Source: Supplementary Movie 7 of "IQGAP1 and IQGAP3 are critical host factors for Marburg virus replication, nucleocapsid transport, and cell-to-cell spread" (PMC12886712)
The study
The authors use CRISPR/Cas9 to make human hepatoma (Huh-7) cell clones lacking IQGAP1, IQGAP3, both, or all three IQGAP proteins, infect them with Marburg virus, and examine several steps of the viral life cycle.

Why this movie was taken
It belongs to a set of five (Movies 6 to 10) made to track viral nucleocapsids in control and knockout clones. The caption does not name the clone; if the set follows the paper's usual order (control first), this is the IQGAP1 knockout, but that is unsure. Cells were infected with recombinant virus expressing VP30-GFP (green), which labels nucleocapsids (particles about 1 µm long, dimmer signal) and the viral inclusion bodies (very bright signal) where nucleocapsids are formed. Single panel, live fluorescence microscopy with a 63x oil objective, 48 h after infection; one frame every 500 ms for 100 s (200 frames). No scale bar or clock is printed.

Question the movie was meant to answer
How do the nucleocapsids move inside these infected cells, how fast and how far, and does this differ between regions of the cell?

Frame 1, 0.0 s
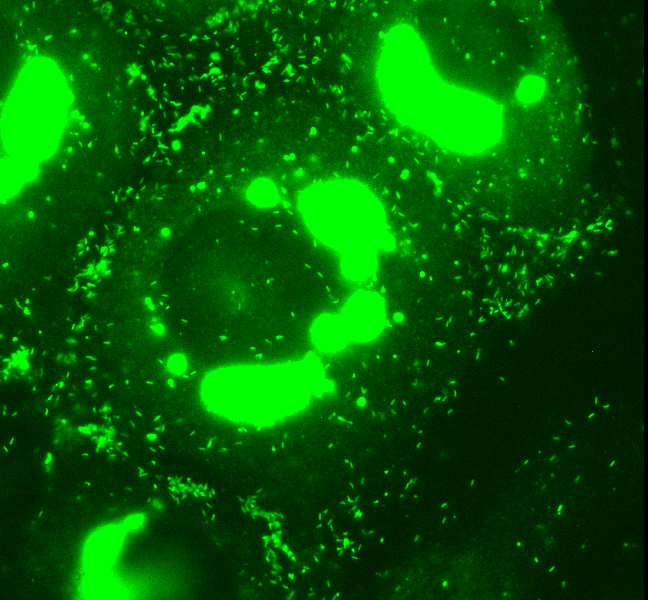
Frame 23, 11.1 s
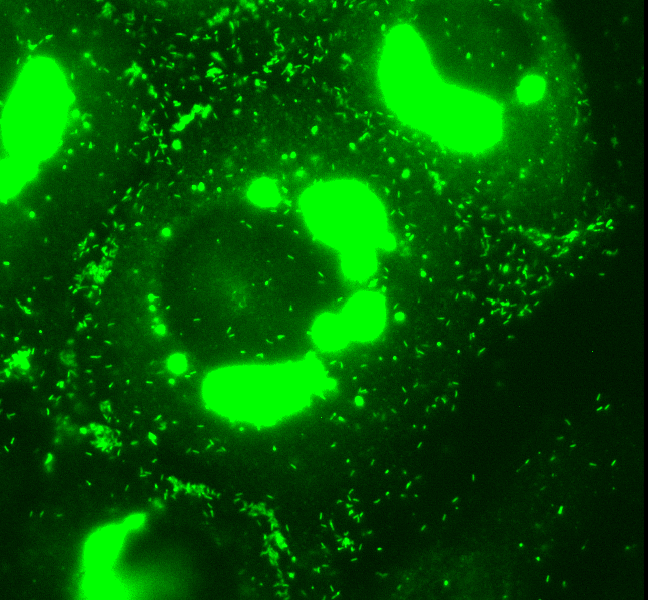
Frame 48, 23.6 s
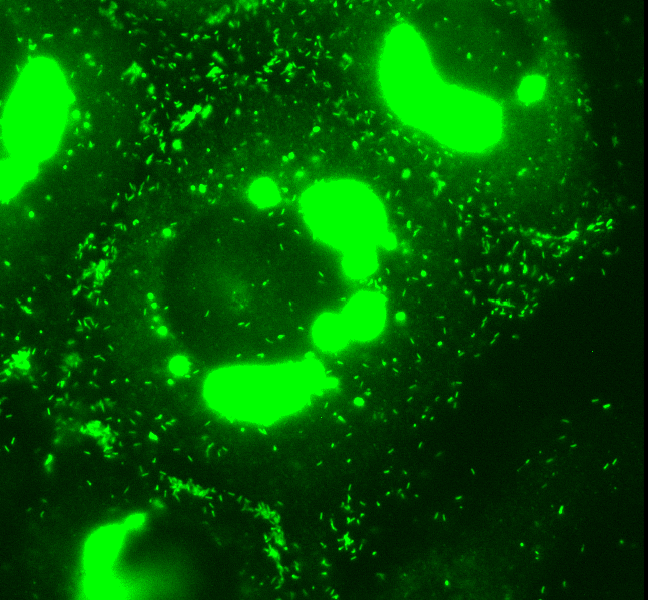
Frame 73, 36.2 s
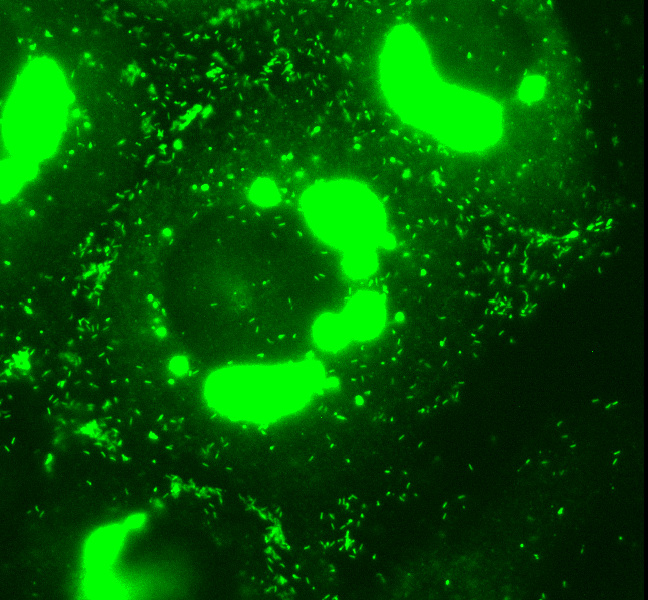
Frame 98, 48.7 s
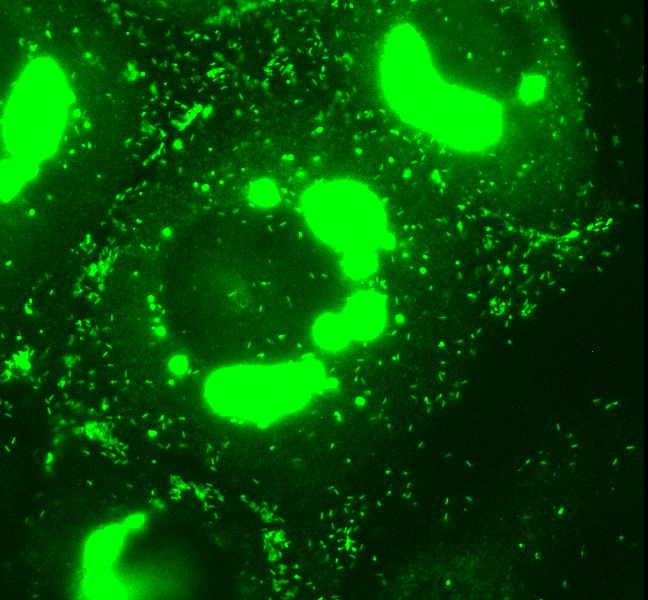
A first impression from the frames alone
Two loose nucleocapsid clusters take on round or ring-like outlines late in the movie, as if their rods were enclosed. Seen: the cluster by the left-hand periphery starts irregular with trailing rods, and from about 82 to 100 s is a compact, nearly circular ball of still-jostling rods. Over about the same period the knot left of the nucleus shows a ring-like arrangement. The summary reports no long-distance movers in the left-hand clusters, although running rods cross nearby cytoplasm. Inference: a smooth round limit around mobile contents looks more like a flexible compartment (vacuole, plasma-membrane invagination, or pocket between cells) than an aggregate, which should be rigid, or open cytoplasm, where rods should leave. If so, the contents could be budded virions or enclosed nucleocapsids, and counting them as cytoplasmic nucleocapsids would bias motility measurements. Alternatives are weak rod-rod cohesion, a cytoskeletal cage, or a small change in focus; similar timing in two places makes focus a real concern.

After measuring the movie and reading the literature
Jostling virus swarms: rounding does not show enclosure
Of two swarms of jostling Marburg virus rods near the left border of one infected cell, one clearly becomes more compact and the other only under some measurements; this does not show that they are enclosed, and they belong to a kind of fast, go-nowhere rods that the authors already report as unexplained.

Marburg nucleocapsids are rods about 1 um long that move on actin from inclusion bodies to the cell edge. The first reader saw two loose clusters at the left of one infected cell become round or ring-like, and suggested that their rods are enclosed. The test that would settle enclosure, a membrane or surface marker, does not exist for this movie.

The rounding is robust in one of the two clusters. For the one left of the nucleus, circularity rises by 0.35-0.45 in 27 of 27 window and threshold settings. For the lower one it rises in 18 of 27 and is flat or falls in 9, so a lasting change is not established, although it looks compact by eye at the end. Neither forms a stable ring. Focus, drift and bleaching do not explain the upper change. It is also larger than in the few other patches measured here, so I cannot call it chance.

Rounding does not show enclosure. The upper core loses 23-33% of its signal in all settings while its surroundings hold theirs, so material leaves it. The lower core shows no consistent loss (-12 to +17%), which corrects my first report. By eye a group separates from it at frames 138-142.

The firmer result is the motion. Signal changes between successive frames are 177-394 units in the clusters and cord (4 of 4 zones), against 8-22 in 5 of 5 comparison regions and under 5 in quiet pixels, so camera noise is excluded. Isolated rods step about 1.6 times as far in mean square at 0.5 s. At 5 s the two groups cannot be told apart, and the interval is too wide to prove confinement. Slower decay is similar in both, so the excess motion is faster than 0.5 s.

Patches of this kind are not peculiar to this movie: candidates occur in all four other nucleocapsid movies and are clear by eye in three. Several fill a broad area smoothly, which would suit a fluid pocket, but those were chosen examples.

The source paper already reports fast peripheral nucleocapsids with little net displacement, suggests filopodia and calls the mechanism unclear; Fig. 4A seems to show this field. Filopodia in Supplementary Fig. S2 average under 0.5 um, narrower than these patches, but infected cells may differ. Pockets (35%) and filopodia (25%) both remain open. A membrane dye with unpermeabilised glycoprotein staining would decide.

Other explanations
1. Fluid-filled pocket, open or between cells, holding virions or nucleocapsids (about 35%; compatible with the swarm reading). For: several patches in Movies 6, 7 and 8 fill a broad area smoothly, as if rods roam throughout it; the upper cluster adjoins a dim band in diffuse GFP. Against: no membrane marker; loose rods at the margins; no dim hole round the lower cluster.
2. Waving filopodia or microspikes (authors' suggestion; about 25%; compatible). For: known budding sites. Against: mean filopodium length in Supplementary Fig. S2 is about 0.33-0.5 um while patches are several um wide, though infected cells may differ; many rods lie flat.
3. Closed vacuole (about 10%). For: smooth patches as above. Against: signal leaves the upper core; rods separate from the lower core by eye; no stable ring.
4. Focus (about 5%). Against: flat sharpness, uncorrelated shapes.
5. Segmentation or chance as the source of the lower rounding (about 45%): 9 of 27 settings show no rise.
6. Weak rod-rod cohesion or an actin cage: untestable here.

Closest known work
Nearest: PMC12886712 (source; opened). Same motion in the same places, reported as unexplained. Left as new: only the shape change of 1 of 2 clusters and the measurement that the excess motion is faster than 0.5 s.
PMC4199773 (opened by keyword): Marburg nucleocapsids accumulate at the periphery when Tsg101 recruitment fails; no second-scale cluster shape in the passages read.
PMC12428937 (opened by keyword): directed nucleocapsid transfer between Huh7 cells at contacts; not jostling clusters.
PMC2861712 (opened by keyword): Marburg budding tomography; only a background passage returned.
PMC3726685 (opened by keyword): sparse HIV compartments in macrophages hold highly motile particles, dense ones packed and immobile ones; a precedent for mobile virions in a compartment, but another virus and cell.
PMC6923871, PMC7407605: abstracts only.

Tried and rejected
Rounding in both clusters: kept for the upper, not established for the lower. Loss of signal from the lower core: rejected. Twofold step size with no extra travel at 5 s: replaced by the same-track comparison, about 1.6-fold at 0.5 s and undecided at 5 s. Raw image autocorrelation: kept only after a camera-noise check. Velocity autocorrelation: weak, near noise for most tracks. Plain threshold outlines chained neighbouring rods. Null patches: few. Patches in other movies were selected by low correlation and viewed as examples (12 panels, 11 of them other than the lower cluster), not scored blind; Movie 10 is too noisy. Focus, drift and bleaching rejected as causes.

